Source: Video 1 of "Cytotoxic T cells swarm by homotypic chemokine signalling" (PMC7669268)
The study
The authors place primary mouse cytotoxic T lymphocytes (CTLs) in 3D collagen around a dense mass of tumour cells and collagen (a "tumouroid"), and study how the CTL population moves and what signals affect it.

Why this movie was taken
It is a long-term recording in the basic description of the model. The tumouroid is made of mouse EL4 lymphoma cells carrying the SIINFEKL peptide, which OT1 CTLs recognise (a "cognate" target). The CTLs are OT1-GFP (Lifeact-EGFP), embedded in the surrounding collagen. The movie has two parts. Total view: a stitched, tiled image with the tumouroid as a light grey disc and CTLs dark. Inset view: the tumouroid edge at higher magnification, brightfield (BF) on the left and GFP fluorescence of the CTLs (FL, bright) on the right. Images were taken every 20 min for 40 h with a 20x objective. Clock in h:min; it may restart for the inset view (not certain). Scale bars 100 µm.

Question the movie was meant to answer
Does the distribution of CTLs relative to the tumouroid change over 40 h, and if so, where and when?

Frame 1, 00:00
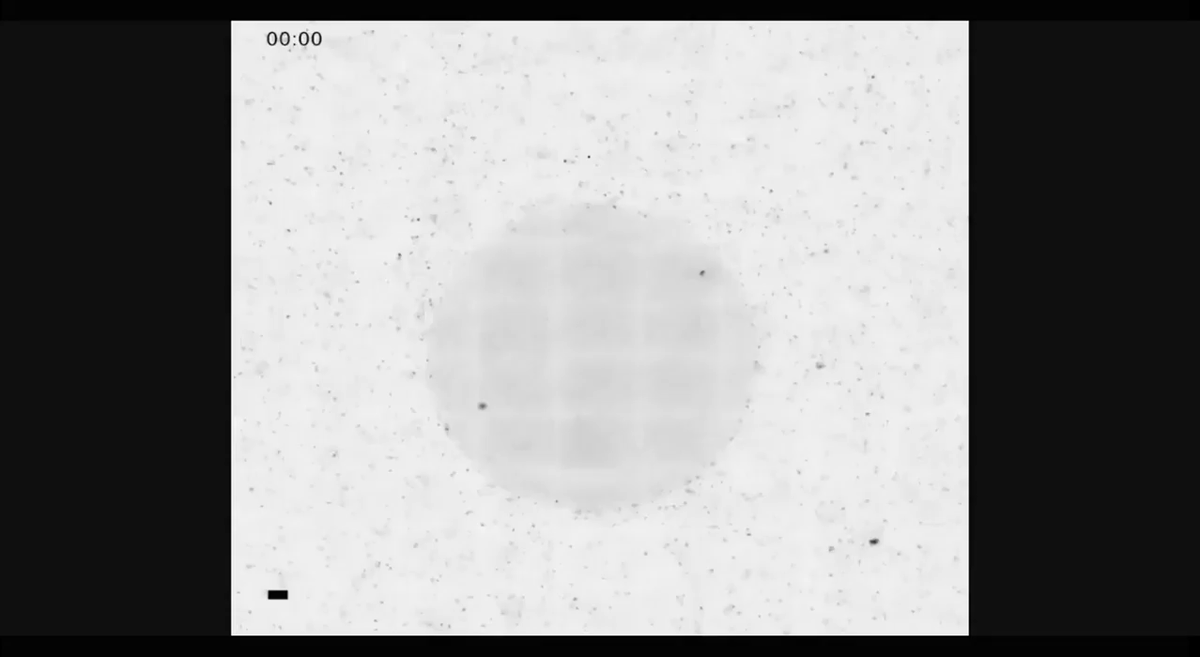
Cytotoxic T lymphocytes (CTLs) crawl through collagen as fast amoeboid cells, driven by actin flow and squeezing through pores in the matrix largely without digesting it. Here OT1 CTLs, whose T-cell receptor recognises SIINFEKL on MHC class I (H-2Kb), surround a packed mass of EL4 lymphoma cells presenting that peptide. On contact, such a CTL normally halts, forms an immune synapse and releases perforin and granzymes; activated CTLs can also secrete cytokines and chemokines. Receptor recognition needs touch, so it cannot by itself guide distant cells. The experiment asks whether the population stays randomly spread, builds up at the tumouroid because wandering cells are caught there, or is drawn in by a diffusible signal.

At the start the CTLs are dispersed through the collagen on all sides, somewhat unevenly, with no dense collar around the tumouroid, which is about 1.7 mm across. A few cells already lie along its margin, as expected if some were embedded there by chance or arrived before imaging. The tumour interior looks almost free of CTLs; its two dark specks are probably clumps or debris, although CTLs deep in such dense tissue could be hidden. One frame cannot show motility or killing, so this distribution is the baseline.

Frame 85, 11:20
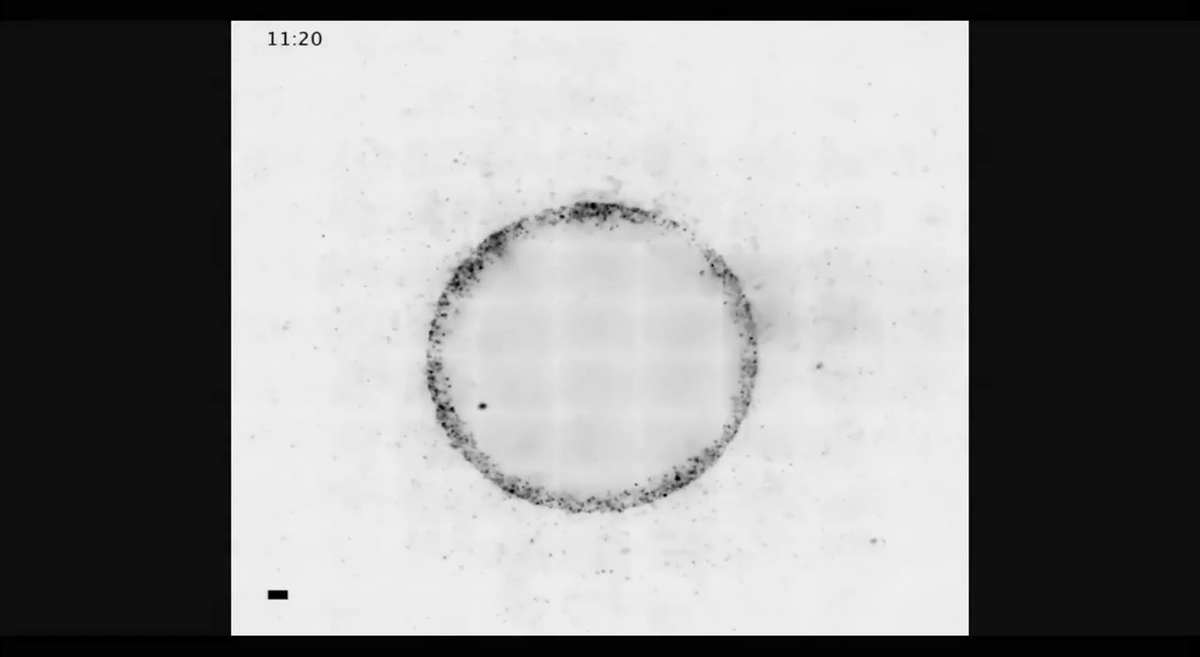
The CTL population has built up in the tumouroid's outer shell while visible cells thin out in the surrounding collagen. Cells begin lining the margin by 1:40 and form a thin, nearly complete ring by 3:40, which then thickens inward to roughly 100 µm. Its outer edge still matches the original tumour boundary, so CTLs have apparently infiltrated the periphery, while the core remains almost free of them.

CTL spots in the collagen fall to less than half by 5:40, and at every distance, out to about 1 mm. Wandering cells held by antigen contact should mainly empty the nearby collagen. Yet uniform loss could also come from dimming or cells leaving focus: around a non-cognate tumouroid (companion recording) CTL signal fades too, although no ring forms. The depletion therefore cannot by itself show long-range attraction, whereas that control does tie the ring to antigen recognition.

By 11:20 the shell carries several times the signal of all the collagen in view at 00:00, so cells from outside the view or focal plane, division or brighter GFP must contribute. Its signal also rises about five times faster near 10:00 than in the first 4 h. Stimulated CTLs secrete CCL3 and CCL4 that draw in more CTLs (PMC10626425); such feedback would fit, but brightening could mimic it. The ring's denser arcs suggest uneven recruitment or easier entry there. Killing cannot be judged here.

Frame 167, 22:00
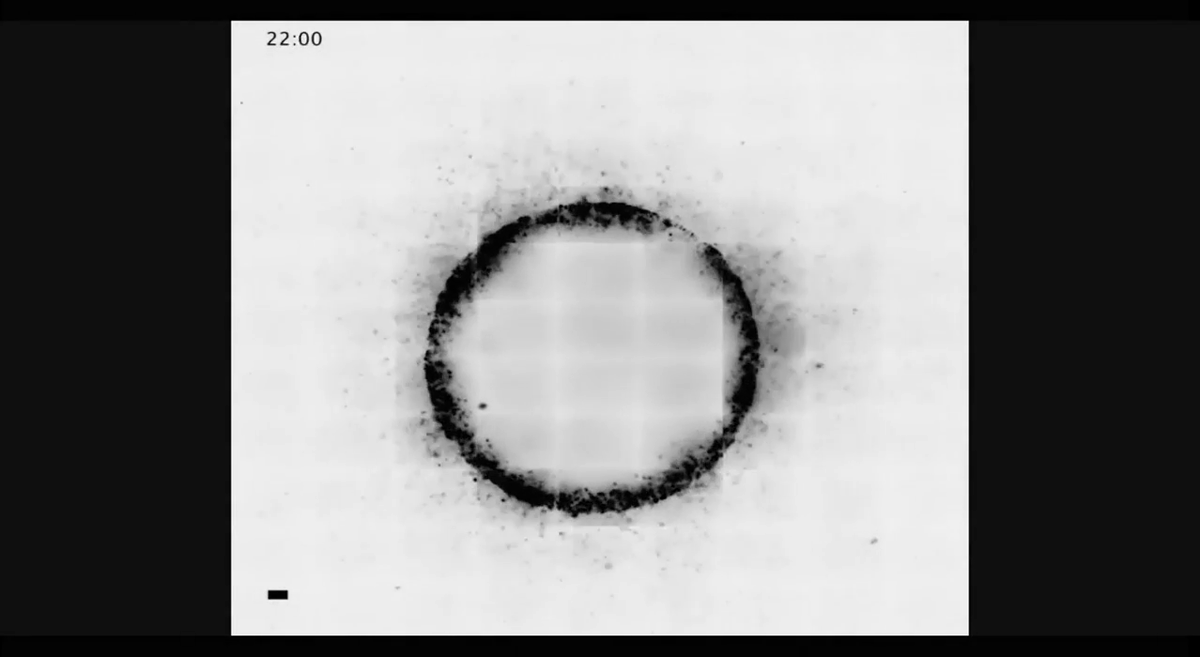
The CTLs keep accumulating at the tumouroid, but mainly by packing the shell they already occupy. Shell signal about triples between 11:20 and 22:00, an underestimate because the display saturates. Separate cells merge into an almost continuous band by about 18:40, while the outer boundary holds and the inner edge advances only slightly in the densest arcs. The core stays almost free of visible CTLs. Antigen contact probably anchors cells among the first targets they meet, and dense tumour packing may also slow them; limited imaging depth could hide some.

The distant collagen is already sparse in visible CTLs, so this gain probably needs cells from beyond the imaged region or division. Activated CTLs can divide within such a period, but brighter GFP per cell would look similar.

Signal in the collagen just outside the margin grows gradually through the interval, with about half of the gain made by 18:40 and separate CTLs clearest from about 20:00. These may be late arrivals queuing or cells spilling from the crowded rim; tile-edged blur exaggerates this halo. One thin arc stays poorly filled, suggesting local limits on entry or retention and little sideways spreading.

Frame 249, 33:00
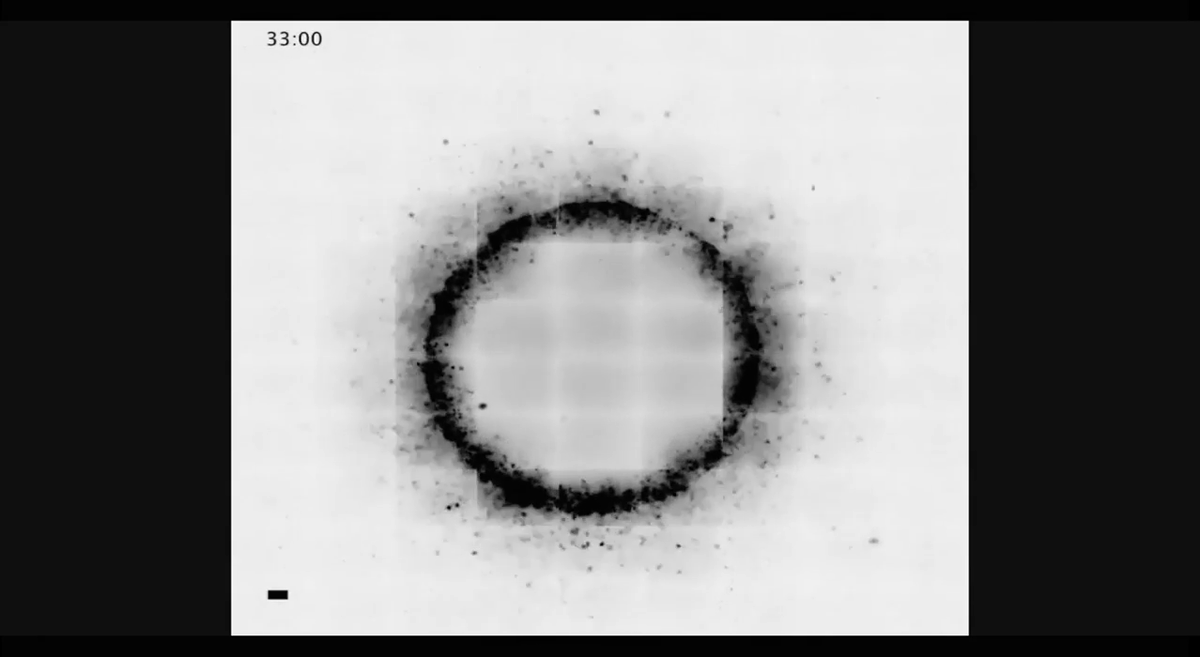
The CTL population has shifted from filling the tumour shell to building up around it. The ring changes little in width, and its inner edge makes no clear advance in these 11 h, so CTLs that reached the periphery are still not visibly penetrating the core. Meanwhile the collar in the adjacent collagen, patchy at 22:00, surrounds nearly the whole tumouroid by about 27:40 and keeps densening, blurring the once sharp outer boundary.

Attraction followed by a crowded, antigen-rich rim would make late arrivals queue outside. But the distant collagen was already nearly empty, so division of activated CTLs and outward spilling are at least as likely. CTLs could also be following EL4 cells that have left the mass, which are not visible here. Some larger spots outside the rim are probably CTL clusters. Out-of-focus and scattered GFP contributes to the haze, and the slightly more broken ring at 33:00 need not mean cell loss. The sparse arc remains thin, again suggesting local control of entry or retention.

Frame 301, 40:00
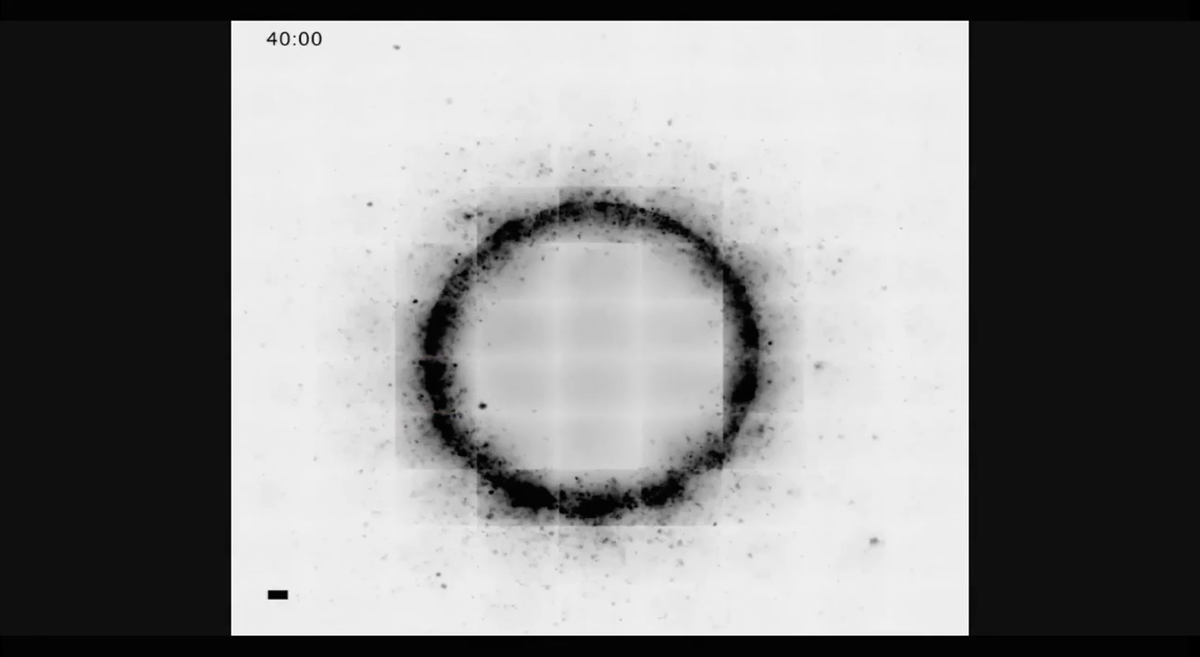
The CTL population has reached a near steady state: the tumour shell stays densely occupied, with no inward advance of the main front in these last 7 h. A few faint spots lie just inside the rim, but the core is still almost free of visible CTLs. Continued antigen contact probably holds the cells at the periphery, since CTLs that do not find their antigen were reported to infiltrate such tumouroids more deeply (PMC10626425). Dense packing may add to this, and CTLs deeper than the optics reach would be missed.

The sparse arc keeps filling slowly and becomes a continuous, still narrow band from about 35:20, yet remains paler than the rest of the ring at 40:00. The limit on entry or retention there therefore looks like a delay rather than a lasting block. Late arrivals, sideways spreading or division could each have filled it.

The outer collar peaks near 35:20 and is thinner on several sides from about 36:40 to 40:00. Some CTLs may be dispersing as attraction or retention weakens, but dying cells or dimmer GFP could look similar. The many small spots that appear in the collagen at 40:00 were mostly not visible 40 min earlier, even far from the tumour, so they probably came into focus rather than migrated out. The early inward redistribution has not been reversed.

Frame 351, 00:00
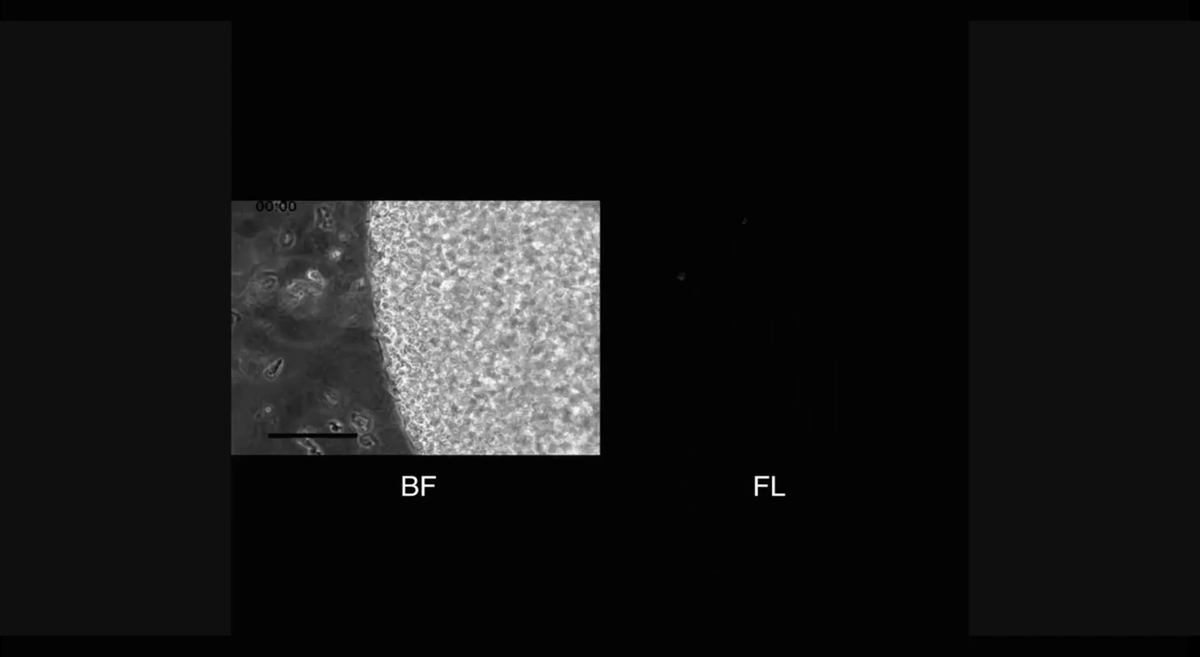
The experiment is back at its starting state, now seen at the tumouroid edge: the clock has restarted, so the empty margin does not mean that CTLs dispersed after 40:00. The EL4 cells form a tightly packed mass that ends abruptly against the collagen, with no visible tumour cells streaming out. CTLs arriving later will therefore pass from open matrix into a crowded wall of antigen-bearing targets, which fits the idea that contact and packing together hold them in the outer shell.

About a dozen or more separate cells lie in the collagen, some rounded and some elongated as motile T cells often are. Most are probably CTLs, yet only two faint Lifeact-EGFP spots show, one in the collagen and one at the margin. Display scaling for a brighter ring hides some dim cells, but not most: the total view at 00:00, with more sensitive contrast, shows only about four spots in this region, including these two. The other cells must have weak or out-of-focus GFP, or not be CTLs. GFP therefore under-reports the cells in the collagen, and this darkness does not show that CTLs are absent. The region carries a dense part of the late ring, making this its local baseline.

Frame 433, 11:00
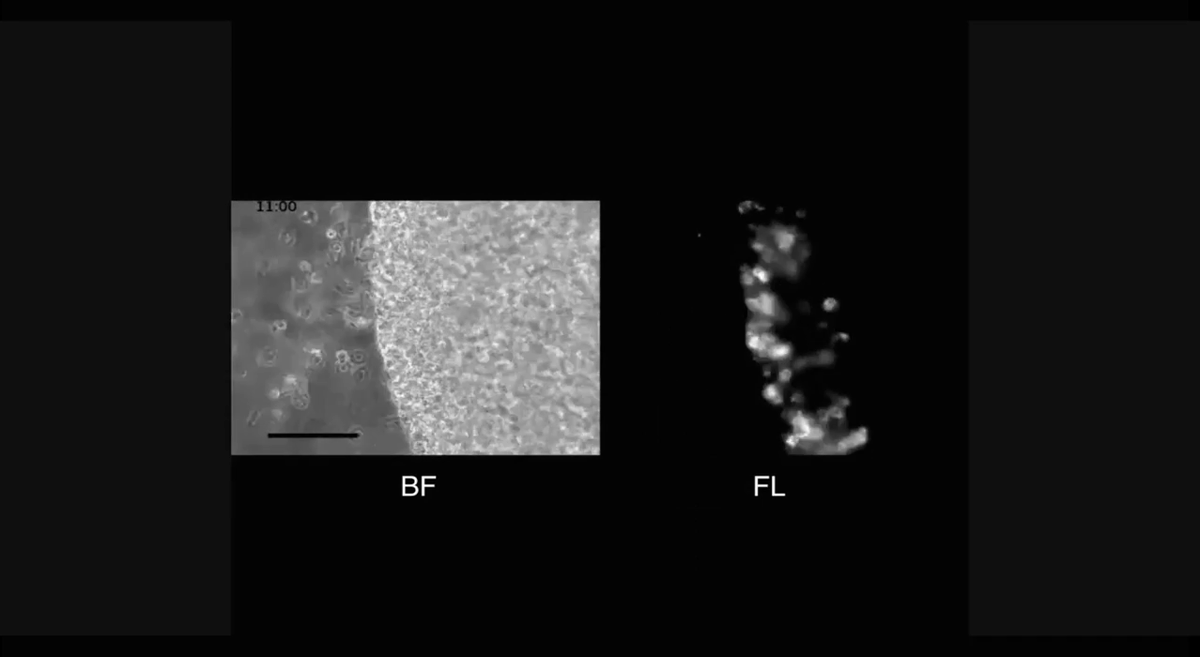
The CTLs are packing into the tumour's outer shell, which confirms at close range that they infiltrate rather than merely line it. Lifeact-EGFP signal rises from a few spots along the margin at 5:20 to scattered cells inside by about 6:40, then to merged patches by 11:00. Its outer limit follows the EL4 boundary, and some cells lie about 100 µm deeper. Patches larger than one cell suggest clustering, through local recruitment, retention at antigen-bearing targets or division.

Many separate cells persist in the collagen throughout, changing positions without an obvious fall in number, yet almost none show GFP. They could be dim CTLs still arriving, non-fluorescent or dying CTLs, or escaped EL4 cells. Losing visible GFP spots from the collagen therefore does not mean that it empties of cells, at least beside the tumour.

Tumour CTLs may also brighten through activation, growth or overlap, so the steep rise after 5:20 is not a pure count. The tumour edge neither retreats nor visibly breaks up, leaving killing unresolved.

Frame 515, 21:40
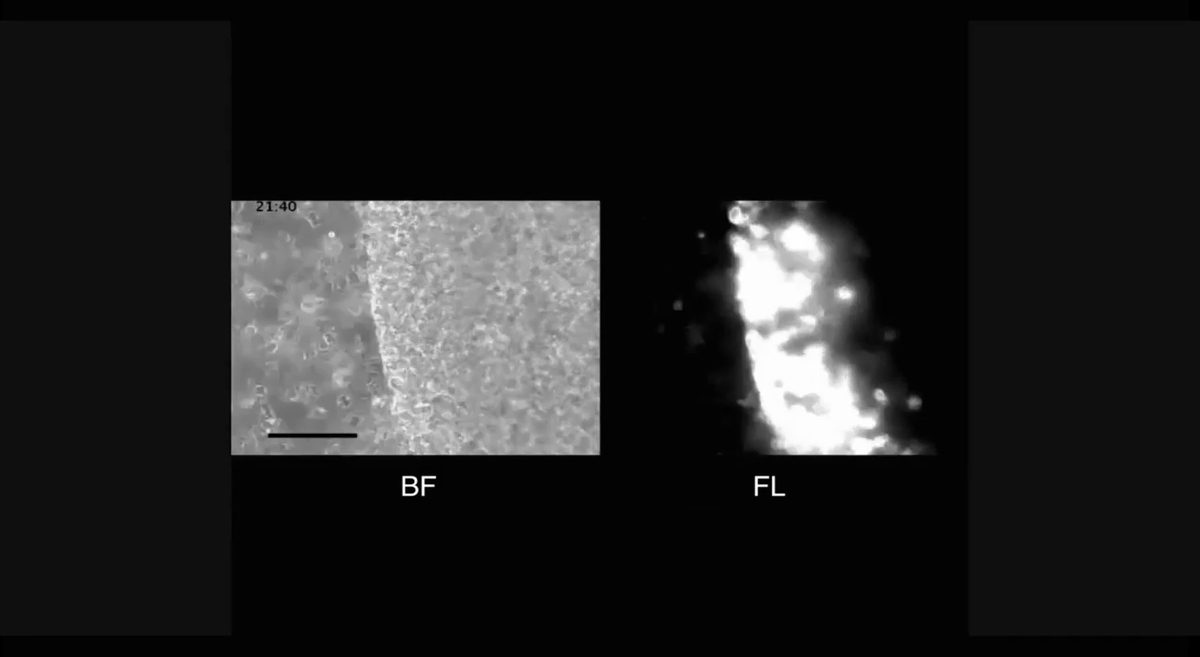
The CTLs are turning a patchy shell into an almost continuous one, mainly by filling gaps. Lifeact-EGFP-positive cells spread through most gaps by 16:00 and merge into large patches by 18:20. Dense areas tend to grow where signal was already strong, fitting local recruitment, retention or division. Saturation and blur after 18:20 exaggerate the merging, so cell number cannot be read from brightness.

The main band thickens inward modestly, while a few separate CTLs lie about 150 µm or more inside the margin, ahead of the main front. One GFP-positive spot, first about 100 µm deep, can be followed from 11:00: it creeps only about 20 to 25 µm, slightly deeper, until about 20:00 and then stays in place to within a few µm. Freely crawling CTLs cover that distance within minutes to tens of minutes, so this one is probably arrested on antigen or trapped by packing, or it may be dying.

From about 20:00, faint GFP-positive cells become clearer outside the margin, supporting real CTLs in the collar. Arrival, outward spilling and brightening of cells already there all remain possible. The EL4 mass does not retreat, so killing is still unresolved.

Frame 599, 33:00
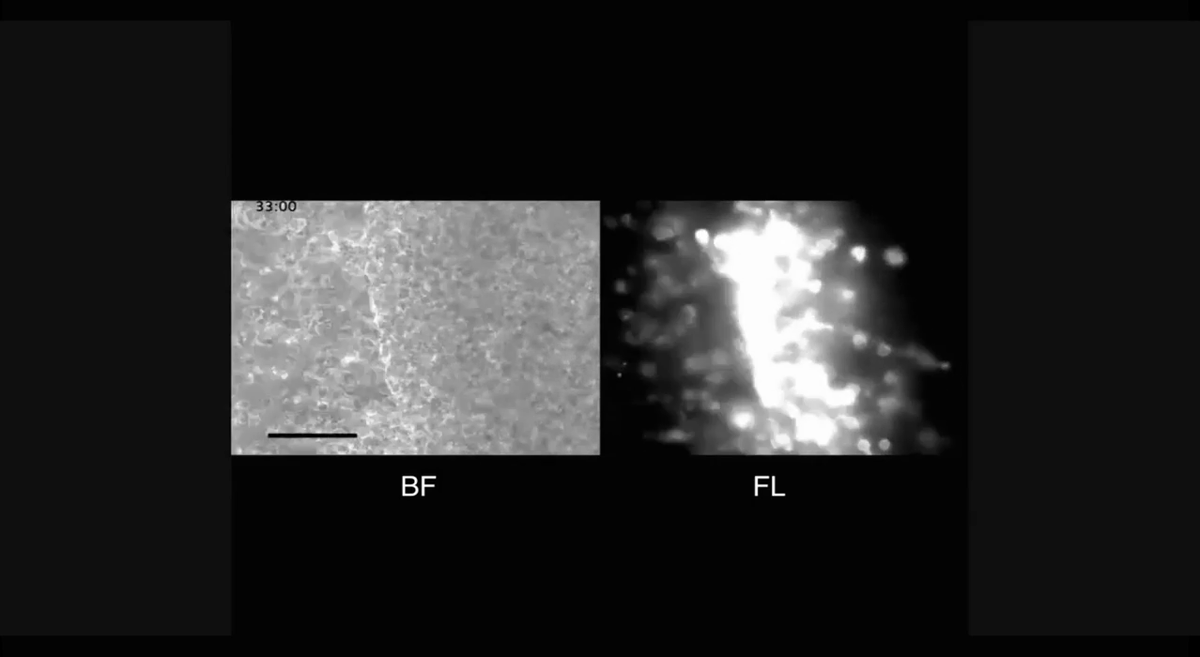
The CTL population now spreads to both sides of the tumour edge while its dense core stays in the outer shell. The Lifeact-EGFP band is fullest around 25:20 to 27:20, then looks more broken on its inner side by 33:00, where single cells lie up to about 200 µm deep. One spot about 100 µm deep still holds its place, fitting arrest or trapping, while a thin streak deeper in suggests elongated, possibly migrating CTLs.

In the collagen, GFP-positive cells multiply mainly after 27:20, reaching well over 100 µm out. Bright clumps near one part of the rim follow an outward bulge at 27:20, supporting spilling there, though untracked. Division and late arrival remain possible.

Brightfield shows the collagen becoming crowded, with the nearly cell-free strip beside the tumour filled by 29:20. Many of these cells match no bright GFP, so escaping or dividing EL4 cells may contribute. The original edge persists, so killing remains unresolved.

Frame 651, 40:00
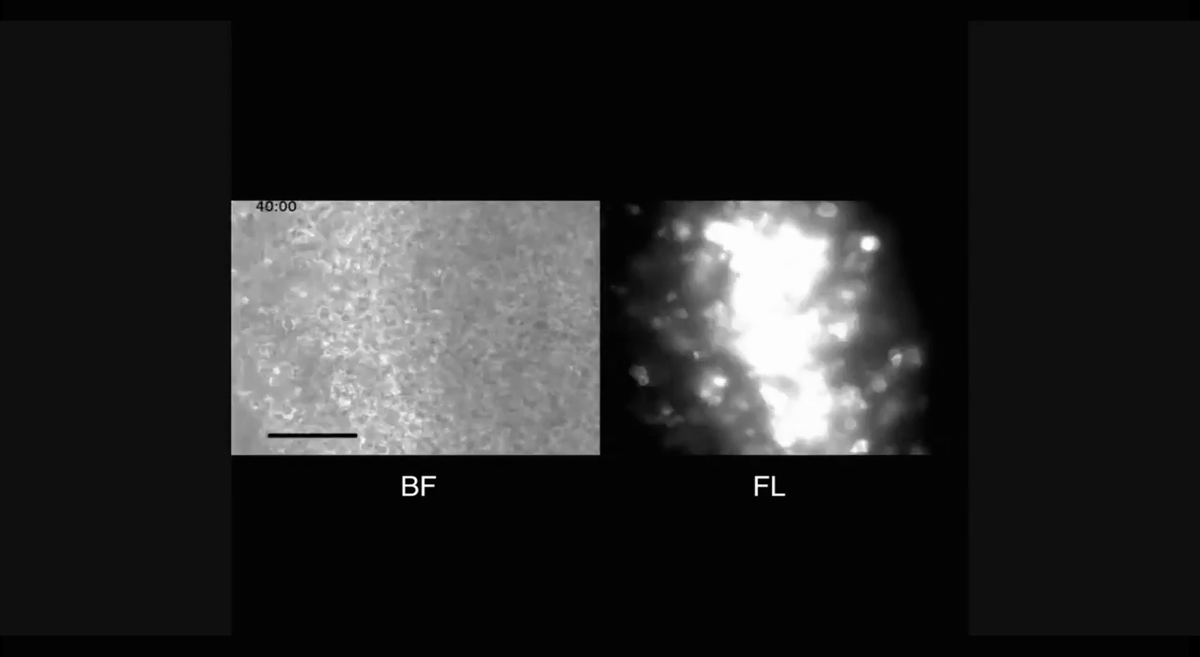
The CTL population near the tumour edge has reached a plateau: the Lifeact-EGFP band keeps its place in the outer shell, without a sustained inward advance. It alternates between merged (35:20, 40:00) and gapped (36:40 to 38:40), probably from changes in focus, so the gaps need not mean cell loss.

Individual CTLs still behave differently within this stable pattern. The spot about 120 µm inside has not moved measurably throughout these 7 h, fitting lasting arrest, trapping or a dead cell. Around 140 to 170 µm inside, a few bright cells draw closer together from about 35:00, shifting only tens of µm, and one bright spot remains from 38:40; they may be antigen-held cells that still shuffle, with others lost from focus. About 200 µm in, signal alternates between streak and compact spot near one place, fades out by 38:40 and is only weakly present again at 40:00. This suggests a shape-changing CTL moving in and out of focus, though its identity is uncertain.

GFP-positive cells persist in the collagen without clear net gain, so spilling or arrival has probably slowed. The EL4 edge, still traceable at 38:40, blurs at 40:00; a focus shift could explain this, leaving killing unresolved.

